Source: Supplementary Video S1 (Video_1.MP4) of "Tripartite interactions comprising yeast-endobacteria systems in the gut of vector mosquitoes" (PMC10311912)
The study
The authors work on Wickerhamomyces anomalus, a sugar-tolerant yeast that lives in the gut of mosquitoes. They ask whether yeast cells, and in particular their vacuole (an acidic storage compartment), can house bacteria, using microscopy, sequencing and culture. The main strain, WaF17.12, came from the gut of a female Anopheles stephensi malaria mosquito.

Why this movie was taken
It is part of the first microscopic look at WaF17.12. A drop of axenic culture (grown in YPD medium with ampicillin at 30°C) was viewed live on a laser scanning confocal microscope, 100× objective, in bright field. It is a single grey-scale panel with no stain or fluorescent marker. The red arrows were added by the authors and stay fixed in the image. Scale bar 10 µm (as given for the matching still figure). Culture age for this clip, frame interval and duration are not stated; no clock is printed.

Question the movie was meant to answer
What can be seen inside the yeast cells, especially in the vacuole, and does its position change over time or stay the same?

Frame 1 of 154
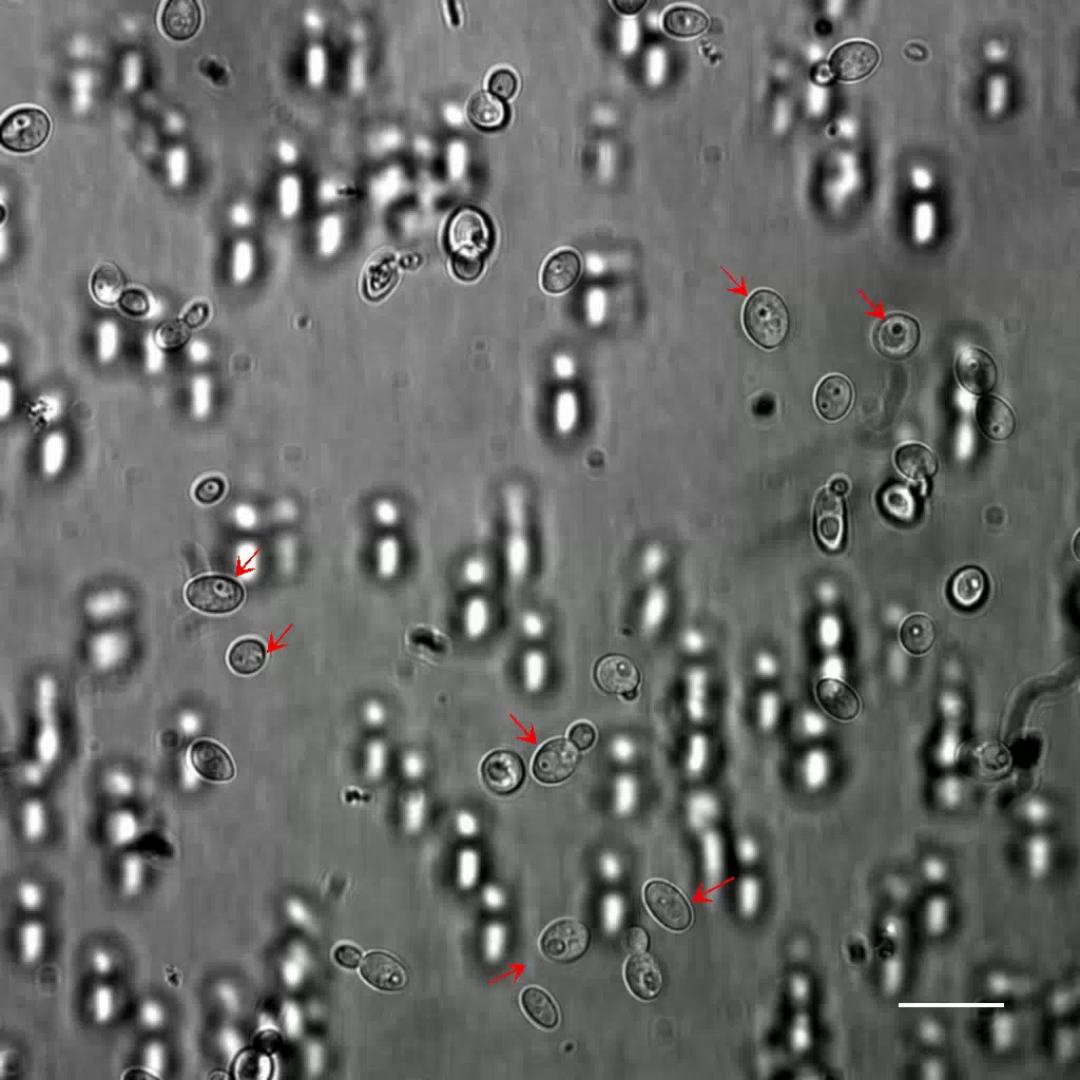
These are living cells of the yeast *Wickerhamomyces anomalus*, most of them ovals about 4-6 µm long enclosed by a stiff wall. Inside, granular cytoplasm surrounds the vacuole, a fluid-filled acidic compartment that in yeasts generally stores ions, amino acids and polyphosphate and degrades worn-out cell material. Contrast here comes only from differences in how cell parts bend light, so a watery vacuole looks smooth and a dense body inside it stands out.

The population includes cells that are dividing or have recently divided: several mothers carry a smaller bud or daughter at one end, although a still cannot show whether buds are growing. Many other cells lie at different depths, as blurred bright shapes. In several arrowed cells, a rounded, smoother area, probably the vacuole, holds one compact body, roughly 1 µm or less across; the clearest examples are the oval at the left and the budding mother near the centre. The two upper-right arrowed cells also hold a sharp dark body, but in the round one it sits at the edge of a large grey compartment, so its place is less certain. The lowest arrowed cell has a bright body in a dark rounded compartment, and the lower-right oval shows only faint marks.

Such a body could be a bacterium, but also a polyphosphate granule, an autophagic body or a lipid droplet near the vacuole. The movie tests whether these bodies move. Movement would suggest they are free in fluid, but Brownian motion also shakes lifeless granules, so movement alone would not identify bacteria.

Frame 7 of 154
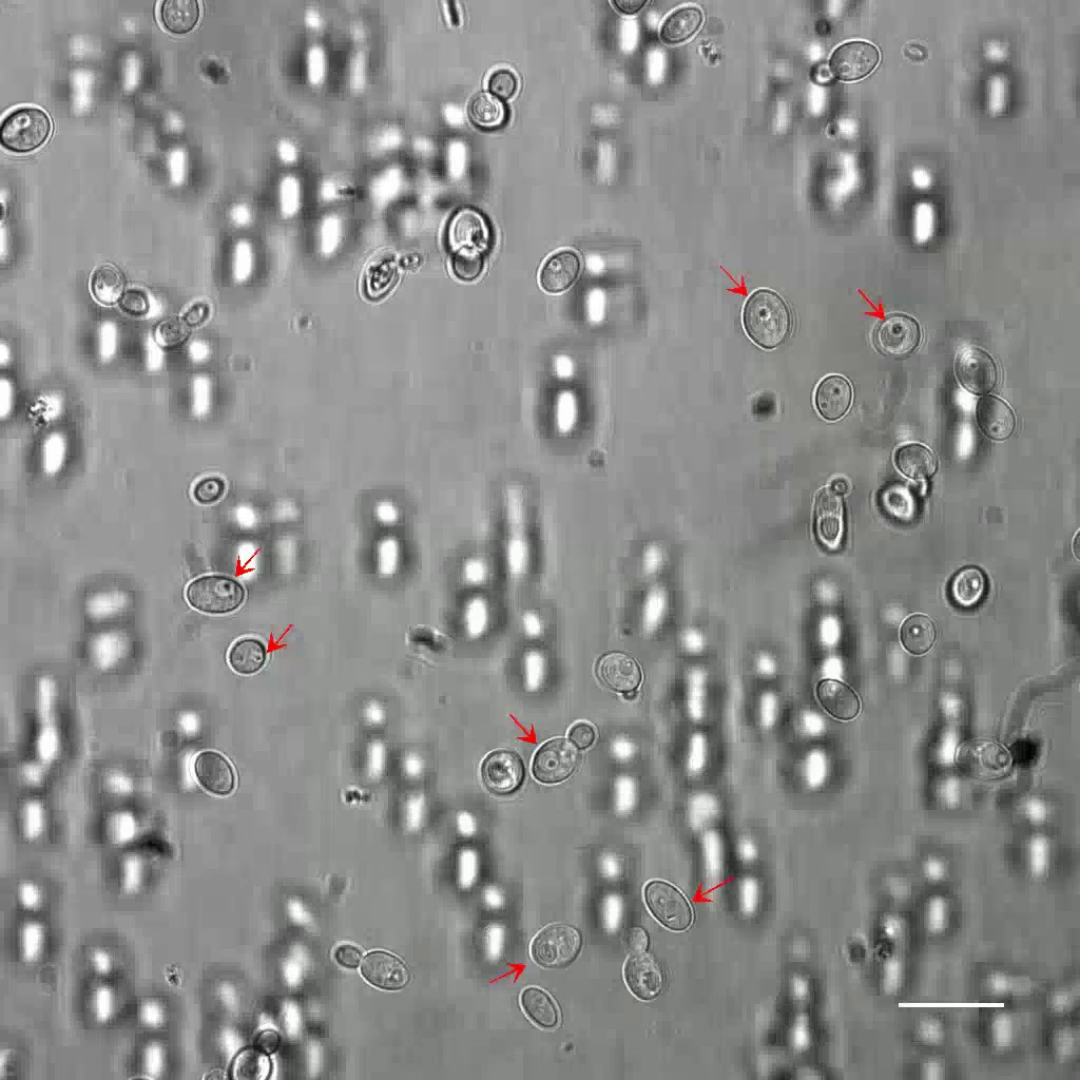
The yeast cells themselves stay almost still, while the small bodies inside some of them shift. In the arrowed budding mother near the centre, the dark body moves about 0.7 µm, from near the side toward the middle, though the cell wall and bud keep their places. In the arrowed oval at the left, the body crosses a similar distance to the other side of the clear rounded space. This suggests that these bodies are loose in fluid, probably vacuolar sap, because cytoplasm is crowded and would hold a particle this size more tightly. In the lower-right oval, a short, thin dark bar appears where only faint marks lay. In the two upper-right arrowed cells, the dark bodies stay fixed to within 0.1 µm.

The arrowed cell near the bottom is less informative: its contents look rearranged, but the whole cell has also drifted, so rolling could expose a different plane. The overall image contrast also changes here, which could alter faint inclusions but cannot displace a dark body inside a still wall. Buds do not visibly enlarge. Thermal jostling can explain the displacements so far, so they do not distinguish bacteria from granules.

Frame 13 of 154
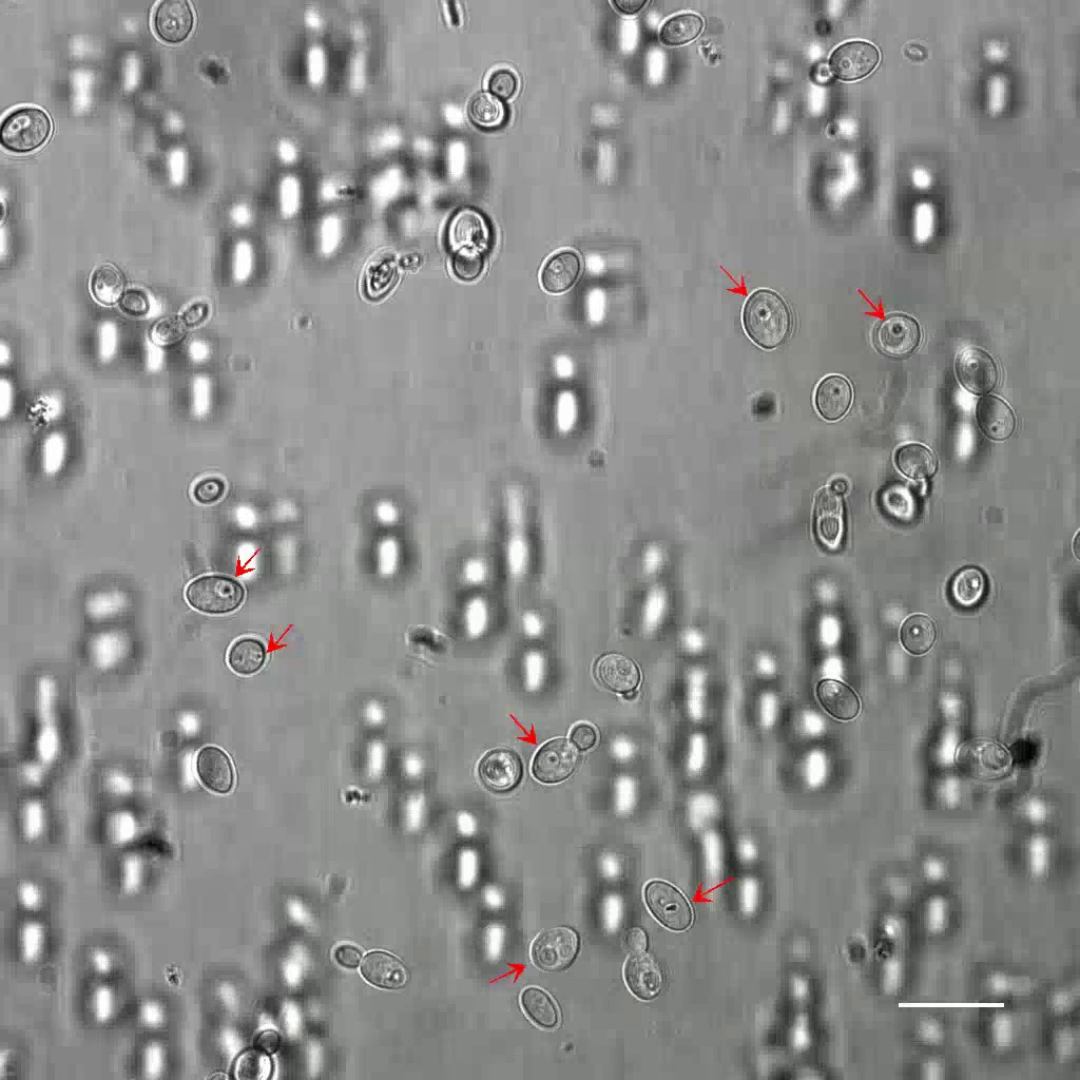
The arrowed bodies keep moving inside cells that hold their place, and one now shows its shape. In the arrowed oval toward the lower right, the thin, faint bar has become a sharp, dark short rod about 1 µm long, lying roughly 0.8 µm nearer the cell's middle. The wall's position and focus are almost unchanged, so the body itself has probably shifted and come into better focus. A rod fits a bacterium better than a round granule does, although two touching granules could look the same.

In the arrowed oval at the left, the dark body shifts by about 0.3 µm and stays inside its clear space, as expected of a particle confined by a vacuolar membrane. The central mother's body moves about as far, some 0.4 µm toward the bud, again inside its rounded area. The bodies in the two upper-right arrowed cells do not measurably move, so they may be more constrained. The lowest arrowed cell now shows two rounded compartments, but it has drifted again and may have rolled. No directed swimming is evident.

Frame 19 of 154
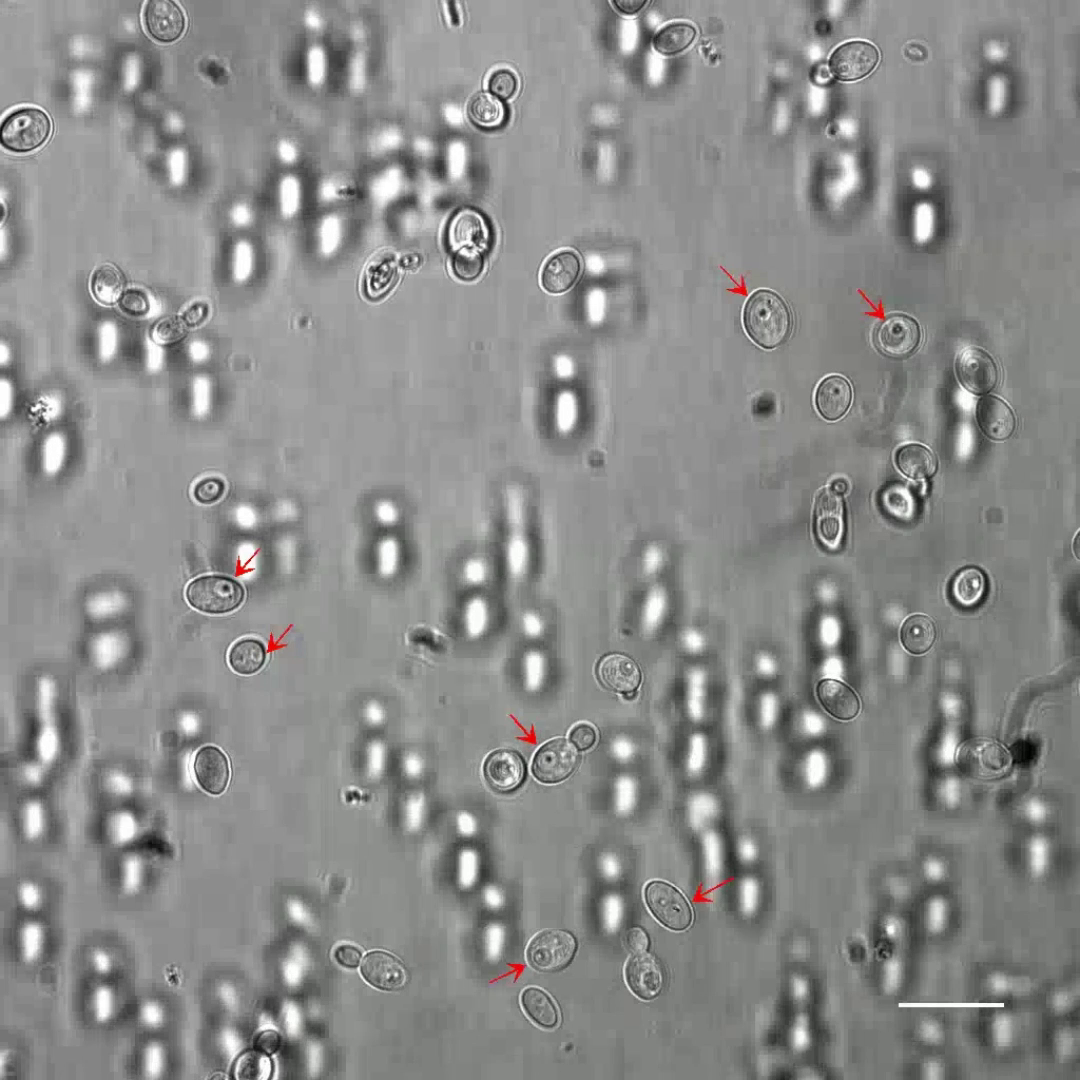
The inclusions keep moving within cells that hold their place, and the rod-like profile has proved transient. In the lower-right arrowed oval, the sharp dark rod has become a smaller, oblique dark mark about half a micrometre farther along, while the wall looks unchanged. The bright spot nearby has not moved since the start, so it is a separate, fixed inclusion and not a fragment of the rod. The body has probably turned or partly left the focal plane. A short rod seen obliquely would look like this, but so would a pair of granules, so the earlier shape remains only suggestive.

In the central mother, the body is now darker and rounder and lies about 0.4 µm farther from the bud. The body in the left oval stays inside its clear space. The upper-right oval adds a contrast within one cell: its main dark body is immobile, yet a second, much smaller dark dot has appeared about 1 µm from it. Some particles are therefore free to move even in a cell that holds a fixed one.

The lowest arrowed cell now shows one clear compartment with a dense body instead of two, but its outline has also tilted, so rolling explains this better than vacuole fusion.

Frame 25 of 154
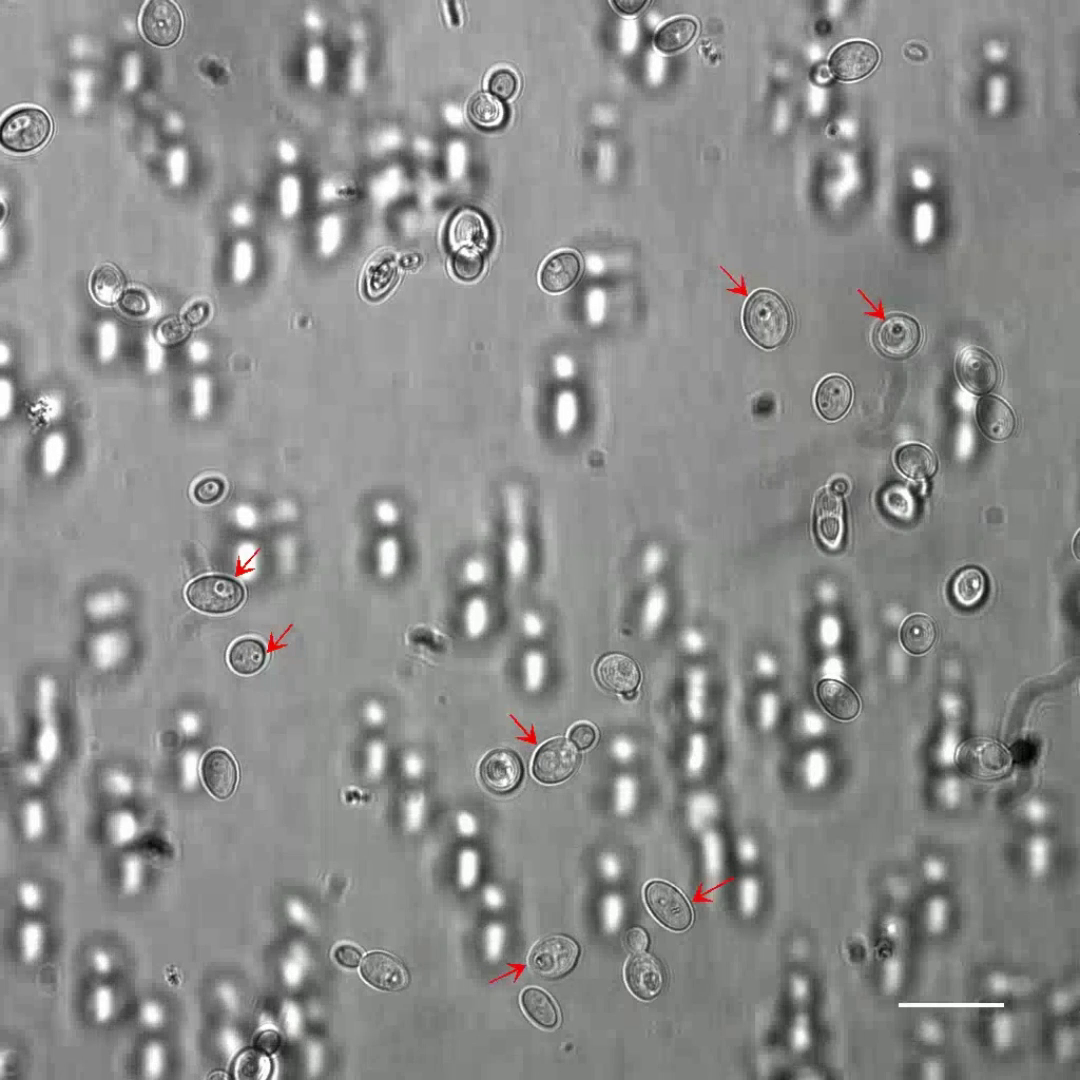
The bodies also appear to move in depth, entering and leaving the thin focal plane while their host cells stay put. In the central mother, the dark body so sharp at the last look is gone, leaving only faint rounded outlines, yet the wall and bud remain equally crisp. A whole-field focus change is therefore unlikely, and the body has probably drifted above or below the plane rather than been digested. The small round arrowed cell shows the reverse: a distinct dark-centred body is now visible on the arrowed side, where there was only a pale patch.

In the left oval, the body has crossed about 0.5 µm to the other side of the same clear space, and its solid dark centre has turned paler, as expected if it shifted both sideways and slightly in depth; nothing shows it swelling. In the upper-right oval the tiny second dot has blurred to a smudge beside the main body, which holds its place, as does the one in the round cell. The lowest arrowed cell has drifted again, so its altered contents remain ambiguous. This three-dimensional wandering fits loose particles in vacuolar sap, but thermal motion is enough to explain it.

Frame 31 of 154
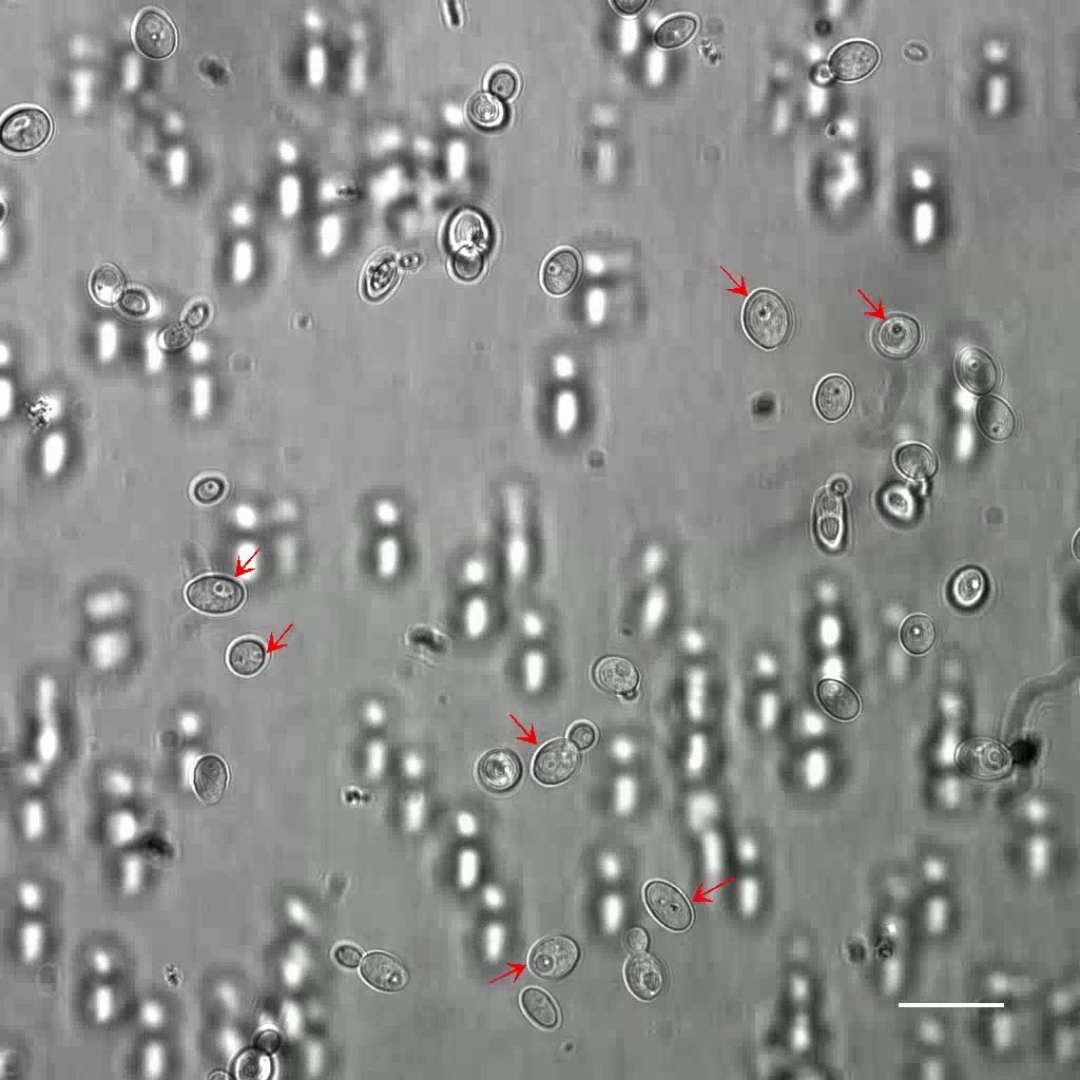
The small bodies keep shifting and passing in and out of the focal plane inside otherwise still cells. In the small round arrowed cell, the dark-centred body has dimmed to a small spot about 0.4 µm nearer the wall, beside a pale patch, while its wall stays crisp. In the central budding mother, a faint ring with a darker centre now shows near the middle. If this is the body that vanished earlier, it is returning toward focus, which favours drift in depth over digestion, though it could be a different inclusion. The lower-right oval shows a compact dark body near its fixed bright spot, but no clear rod.

In the left oval, the body barely moves and remains within the clear space, so confinement, probably by the vacuolar membrane, still holds. The main bodies in the two upper-right arrowed cells do not move. The lowest arrowed cell has hardly moved this time, so its contents can be compared: a bright body now sits at the centre of the rounded compartment, where a dark-and-bright one lay against its edge. This probably is another loose particle in a vacuole. Thermal jostling remains sufficient.

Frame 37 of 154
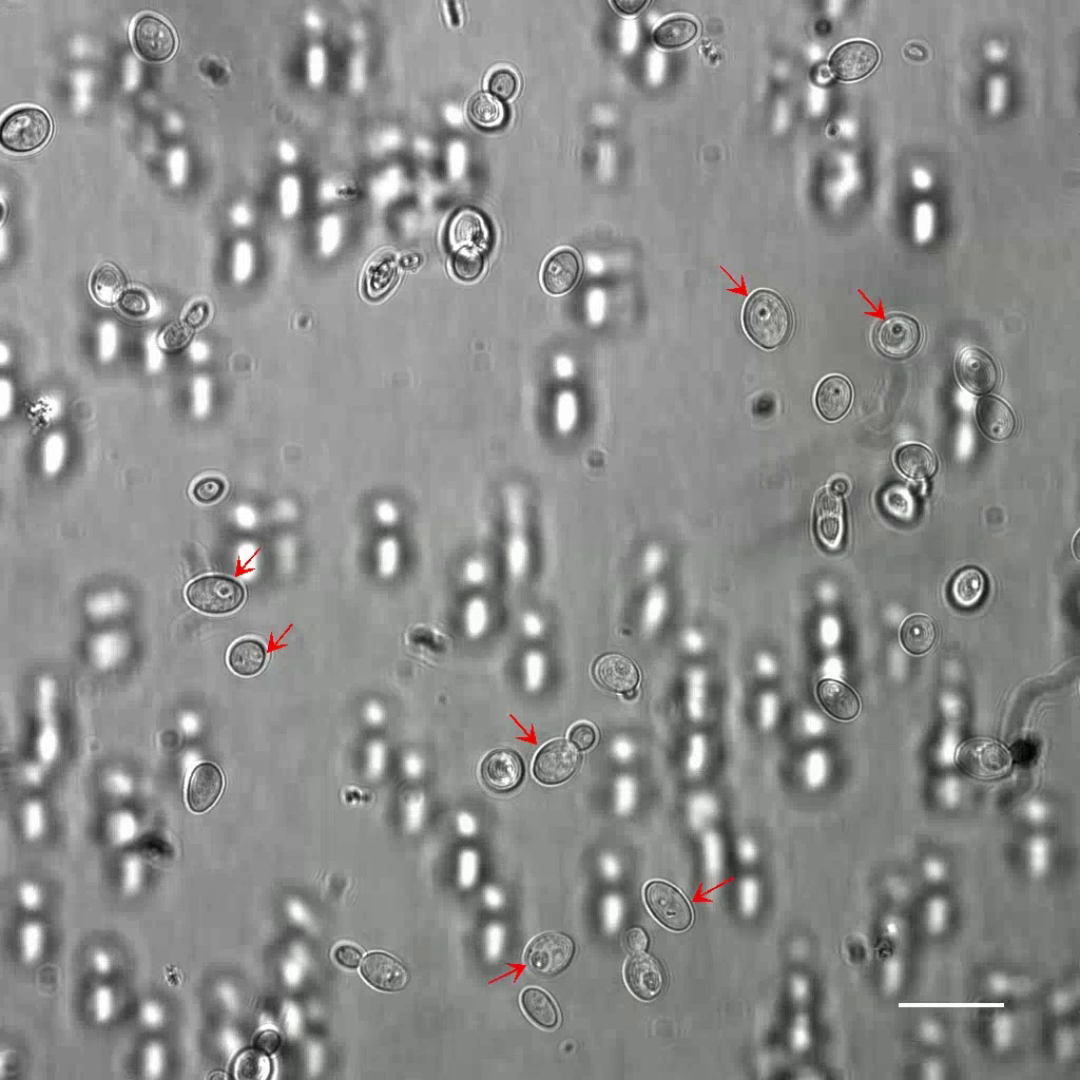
The inclusions are still rearranging inside cells that hold their place, and the central budding mother repeats its earlier behaviour. The faint dark-centred ring near its middle has dissolved into mottled cytoplasm while wall and bud stay crisp. Repeated appearance and loss fits an object wandering through the focal plane better than one being digested, although I cannot be sure it is the same object each time.

In the lower-right oval, the compact dark body has moved about 0.6 µm and is elongated again, a bar roughly 0.9 µm long with two darker ends. A short rod would look like this, and so would two granules held together. In the left oval, the body shifts about 0.6 µm within its clear space, probably still confined by the vacuolar membrane.

The bright body in the lowest arrowed cell now lies against the edge of its rounded compartment, but the cell has drifted and turned, so part of this may be rolling. The main upper-right bodies do not move, and nothing requires self-propulsion.

